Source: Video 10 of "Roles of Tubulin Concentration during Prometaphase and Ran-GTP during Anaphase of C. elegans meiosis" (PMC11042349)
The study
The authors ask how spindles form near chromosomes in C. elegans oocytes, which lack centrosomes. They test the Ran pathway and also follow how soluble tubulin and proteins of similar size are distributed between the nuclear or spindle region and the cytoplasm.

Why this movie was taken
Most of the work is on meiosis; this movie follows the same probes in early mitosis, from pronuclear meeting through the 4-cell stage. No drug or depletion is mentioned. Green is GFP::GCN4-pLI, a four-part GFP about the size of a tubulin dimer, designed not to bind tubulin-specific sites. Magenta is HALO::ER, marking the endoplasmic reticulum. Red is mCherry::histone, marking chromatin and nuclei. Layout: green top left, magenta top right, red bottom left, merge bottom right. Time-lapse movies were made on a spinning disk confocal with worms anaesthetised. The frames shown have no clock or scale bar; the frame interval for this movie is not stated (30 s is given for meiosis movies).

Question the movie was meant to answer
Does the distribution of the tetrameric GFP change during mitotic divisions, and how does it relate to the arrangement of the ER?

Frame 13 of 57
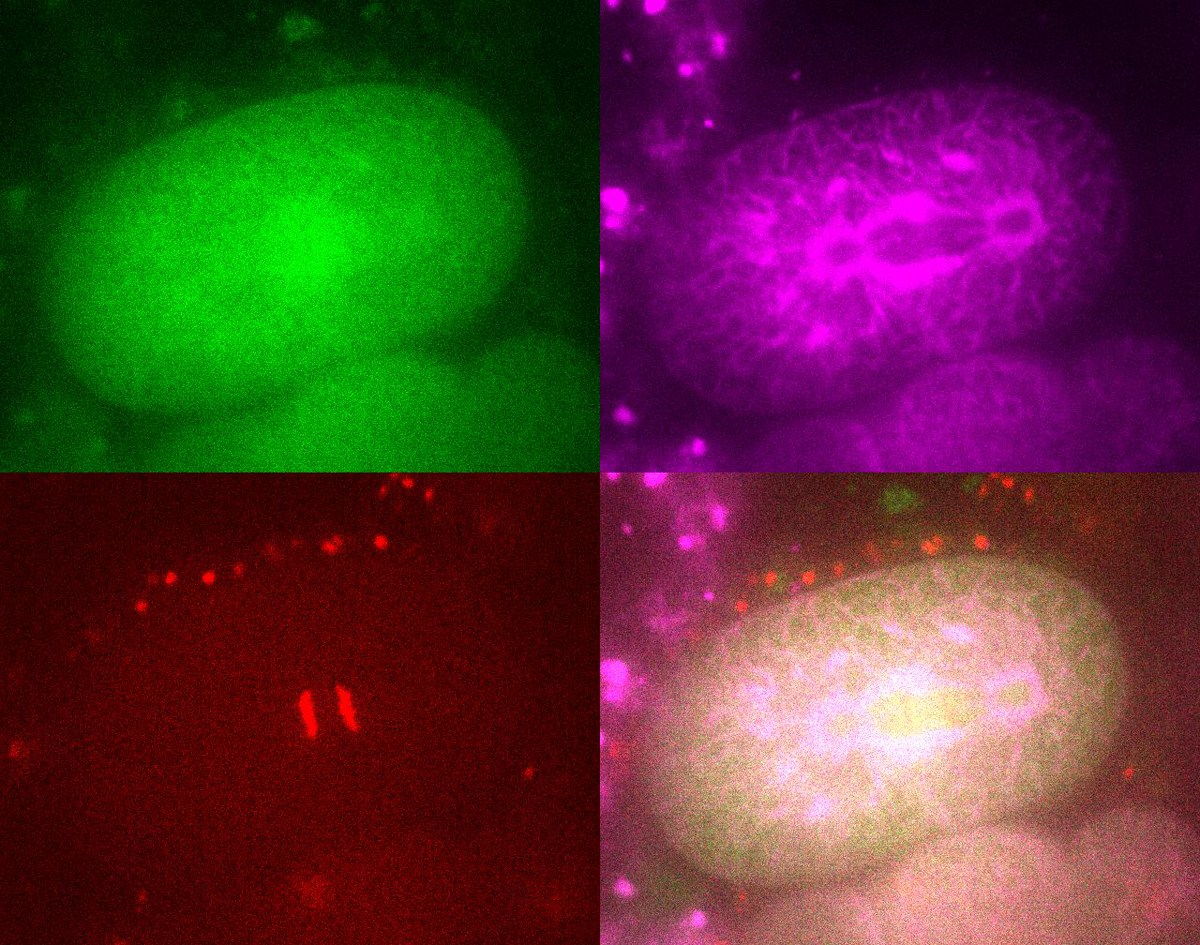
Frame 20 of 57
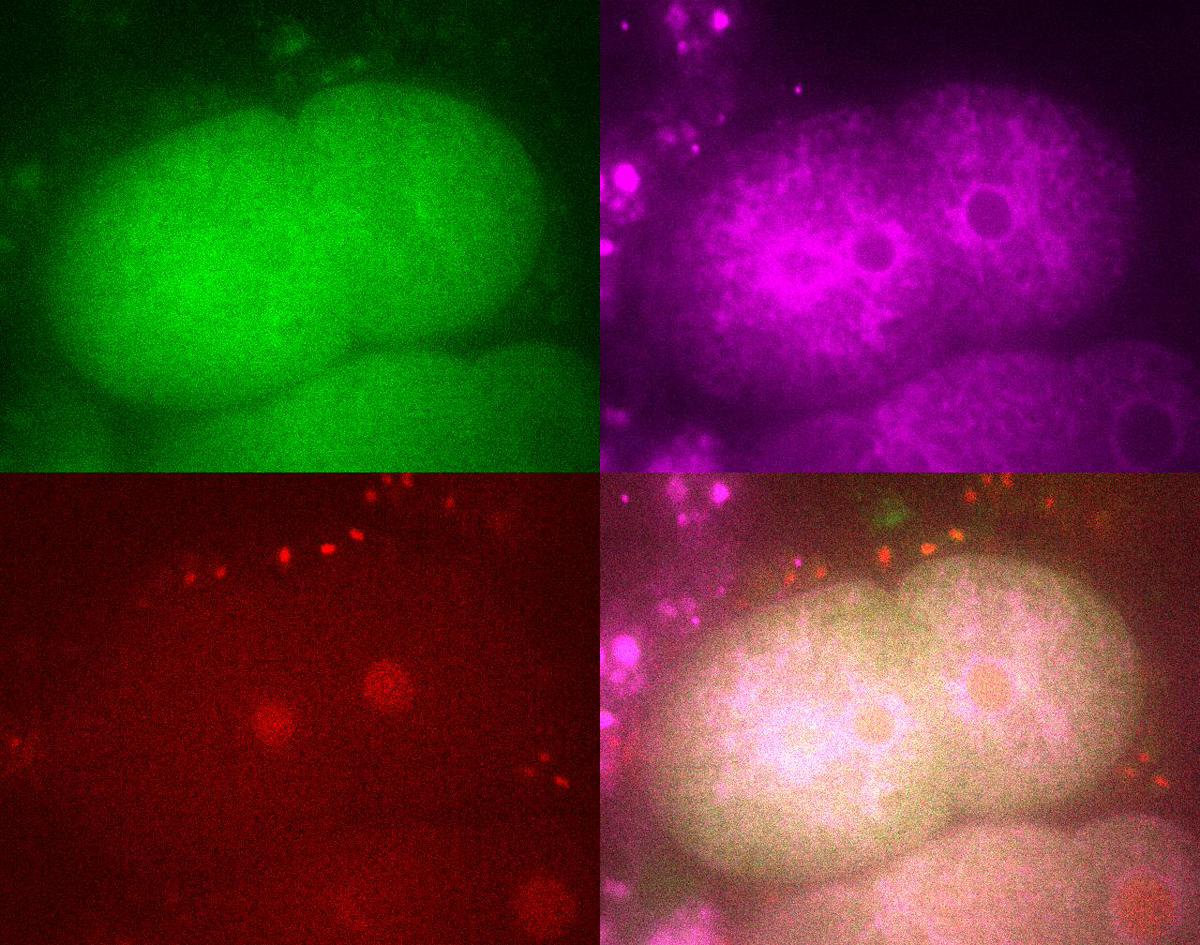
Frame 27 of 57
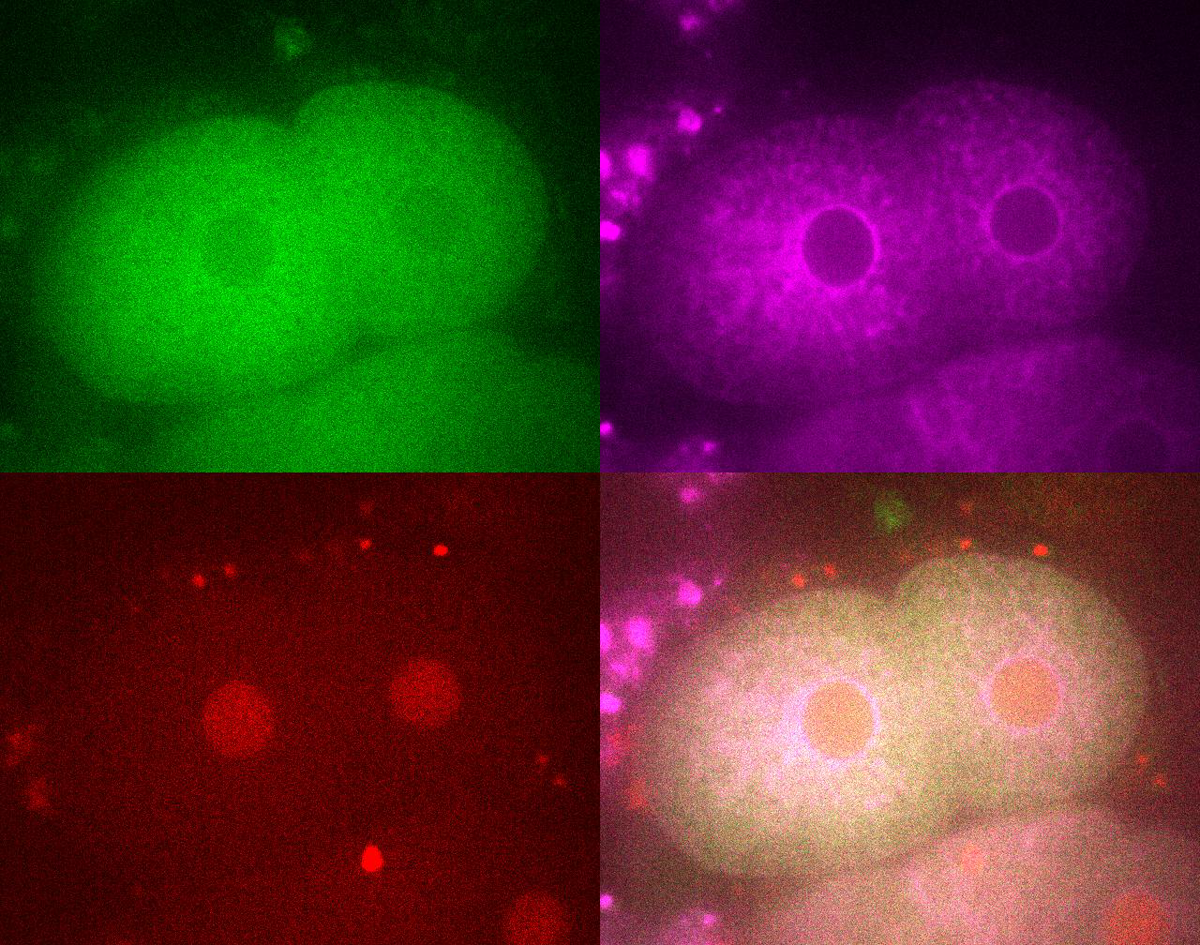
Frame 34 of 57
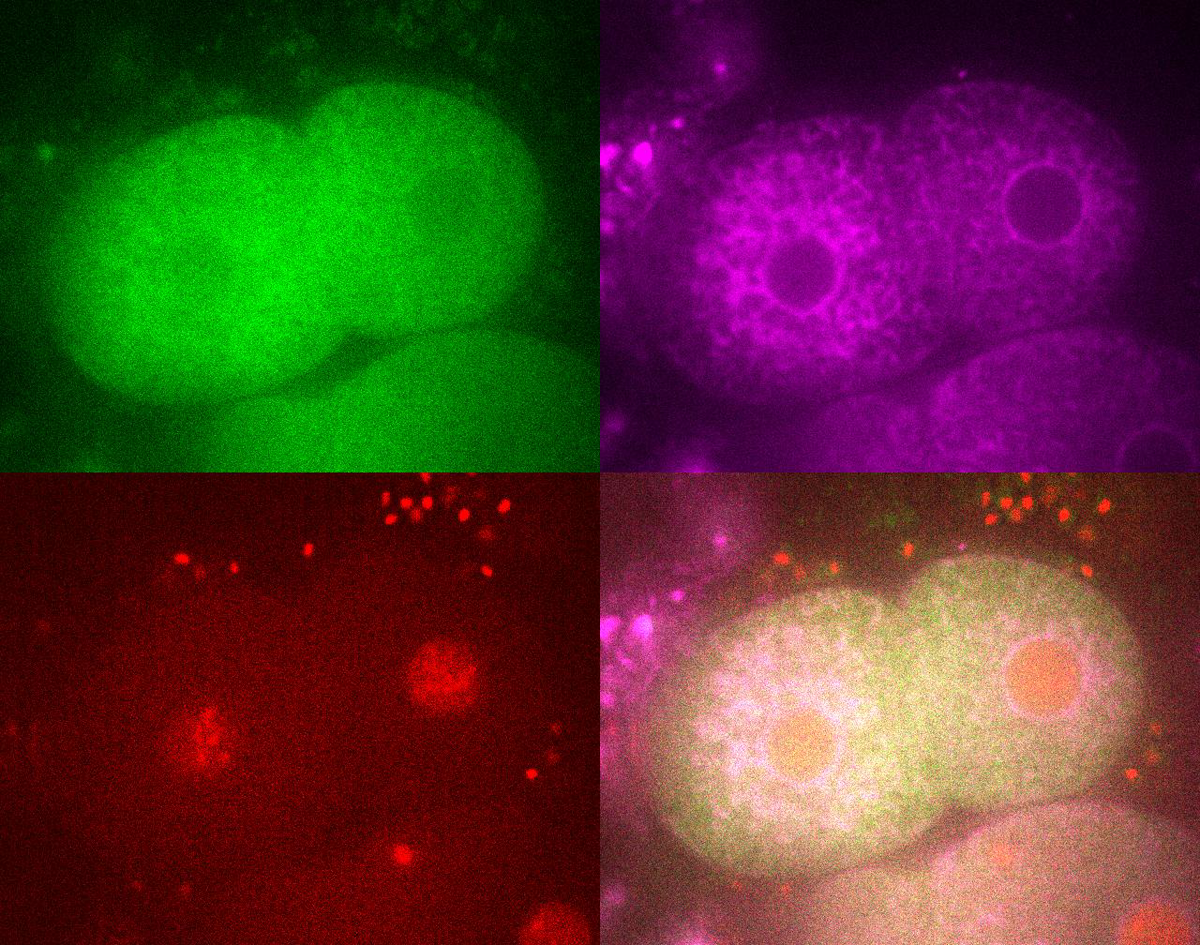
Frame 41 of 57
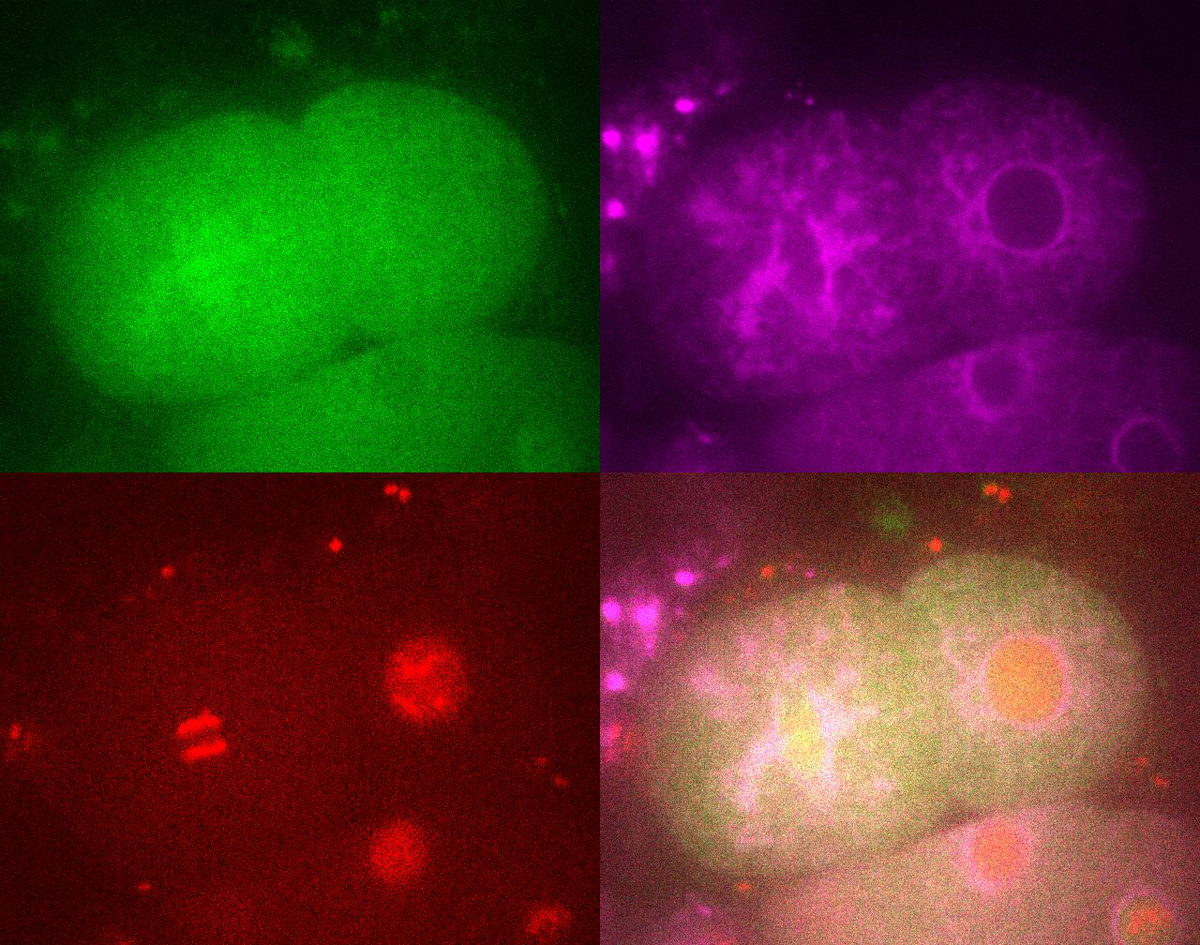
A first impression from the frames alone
A probe not designed to bind tubulin-specific sites exceeds its cytoplasmic level inside the ER-bounded compartment before the metaphase plate forms. Frames: GFP::GCN4-pLI goes from excluded to equal to enriched within HALO::ER rims, clearly at 9-10 in the zygote, 37-39 in AB and 43-47 in P1; a neighbouring nucleus repeats it near 50-53. Established: simple diffusion through a leak can only equalise free concentration. Inference: the ER shell keeps yolk, mitochondria and other bulky bodies out, so more accessible fluid remains per volume and any soluble protein of this size, tubulin included, would be raised near chromosomes without specific binding. Weak binding or active import remains possible.

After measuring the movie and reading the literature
Protein-sized GFP pools inside the dividing nucleus
In all four dividing nuclei seen in this movie, a made-up GFP protein the size of tubulin flows into the nuclear space and becomes brighter there than in the cytoplasm; the authors made the movie to show this and report it.

What cannot be tested here comes first. Nothing in this movie shows whether the probe is mobile, where organelles lie, or how other proteins behave in mitosis. The paper's own tests, in oocytes, contradict the broad form of the reader's mechanism.

In C. elegans embryos the nuclear envelope becomes leaky early in division, yet a shell of ER persists around the spindle until anaphase. The reader noticed a tetrameric GFP becoming brighter inside this shell than outside. That is real in 4 of 4 dividing nuclei. Inside traced ER rims, AB goes from 0.94 to 1.33 and P1 from 1.03 to 1.49. Both zygote pronuclei rise from about 1.1 to at least 1.36, with clipping. A neighbouring embryo's nucleus rises from 0.89 to 1.14 and falls back. Chromosomes are still scattered when the excess appears in 3 of 3 nuclei where this is visible.

The size is less secure than the sign. Other reference rings and backgrounds give peaks of 1.24-1.56 for AB and 1.34-1.68 for P1, and brightness varies across the zygote. Loss in anaphase is only partial in the measured zygote and AB frames. Meiotic movies agree: the same probe rises from 1.04 to about 1.3-1.4, and non-polymerising tubulin rises too.

While the ER-bounded area shrinks by 38-50% in both traced nuclei, the ratio climbs slightly, so estimated content falls. This suggests exchange near a steady partition, not trapping; it is inference from one plane.

The proposed cause, that organelles take up cytoplasmic volume, is the authors' model. Meiotic evidence supports it: organelles stay outside and their area predicts 1.3-1.4-fold. But neutral, positive and extra-negative tetramers of similar size do not become clearly enriched, the HALO tag returns to 1:1, and a ribosomal protein only equalises. P1 exceeds the prediction, and spinning disk understates contrast. Volume exclusion is therefore at best one part, and 'any soluble protein of this size' is wrong for oocytes. Surface- or charge-dependent partition is a serious rival. Import is less likely, since steep entry accompanies histone loss.

The result is not new. Video 10's legend states it, the Results repeat it for mitosis, and the published version keeps it. Tubulin accumulation in worm prometaphase was reported in 2012, according to a review. Only the mitotic ratios and shrinkage figures are added.

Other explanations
1. Charge- or surface-dependent partition, including weak binding, as main driver: about 33%. For: charge variants of equal size differ, and P1 exceeds the organelle prediction. Against: no chromatin preference in GFP; a fixed saturated pool of sites in a shrinking space should raise the ratio more than 12-14% for a 38-50% area fall (inference). Mobility untested.
2. Active import before breakdown: about 6%. For: P1 rises 1.03 to 1.12 with histone still retained (frames 40-42). Against: the steep rise comes with histone loss (2.06 to 1.46 at frame 43); in meiosis the probe reconcentrates at metaphase II without return of NPP-6 or lamin.
3. Trapped probe concentrated by shrinkage: about 4%. Against: AB and P1 reach 1.17 and 1.32 with little shrinkage, then estimated content falls.
4. Optical or display artefact: about 2%. For: absolute ratios shift with ring, and the zygote clips. Against: the rise holds in all nine settings in AB and P1, and cells in one frame are out of step.

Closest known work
Nearest, PMC11042349 (opened): same movie, observation and explanation. Left as new: per-cell mitotic ratios and the shrinkage estimate, from one movie.
PMC11222656 (opened, passages): published version, same Video 10 legend, mitosis claim and charge result.
PMC4588043 (opened, passage): review saying free tubulin accumulates in the pronuclear area in C. elegans prometaphase, citing Hayashi 2012; tubulin, not an inert probe.
PMC12495482 (opened, passages): same lab, forces ER into the meiotic spindle and widens it; not this probe in mitosis in the passages read.
Not openable: PMC3338436 (Hayashi 2012); PMC4555818, a guessed id for Schweizer 2015. Known only through the source paper: about 2-fold tubulin in worm mitosis with a binding view; about 1.5-fold in S2 cells, with organelle exclusion suggested; dextrans in the fly spindle region.

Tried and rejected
The chromatin-centred zygote disc missed the pronuclei before breakdown, so each pronucleus was re-measured, which exposed a positional bias. First ER ring fit overestimated rim radius, replaced by traced rims. First oocyte track lost the nucleus after frame 13, replaced. Duplicates, bleaching and global rescaling not found. Searches did not retrieve Schweizer 2015.

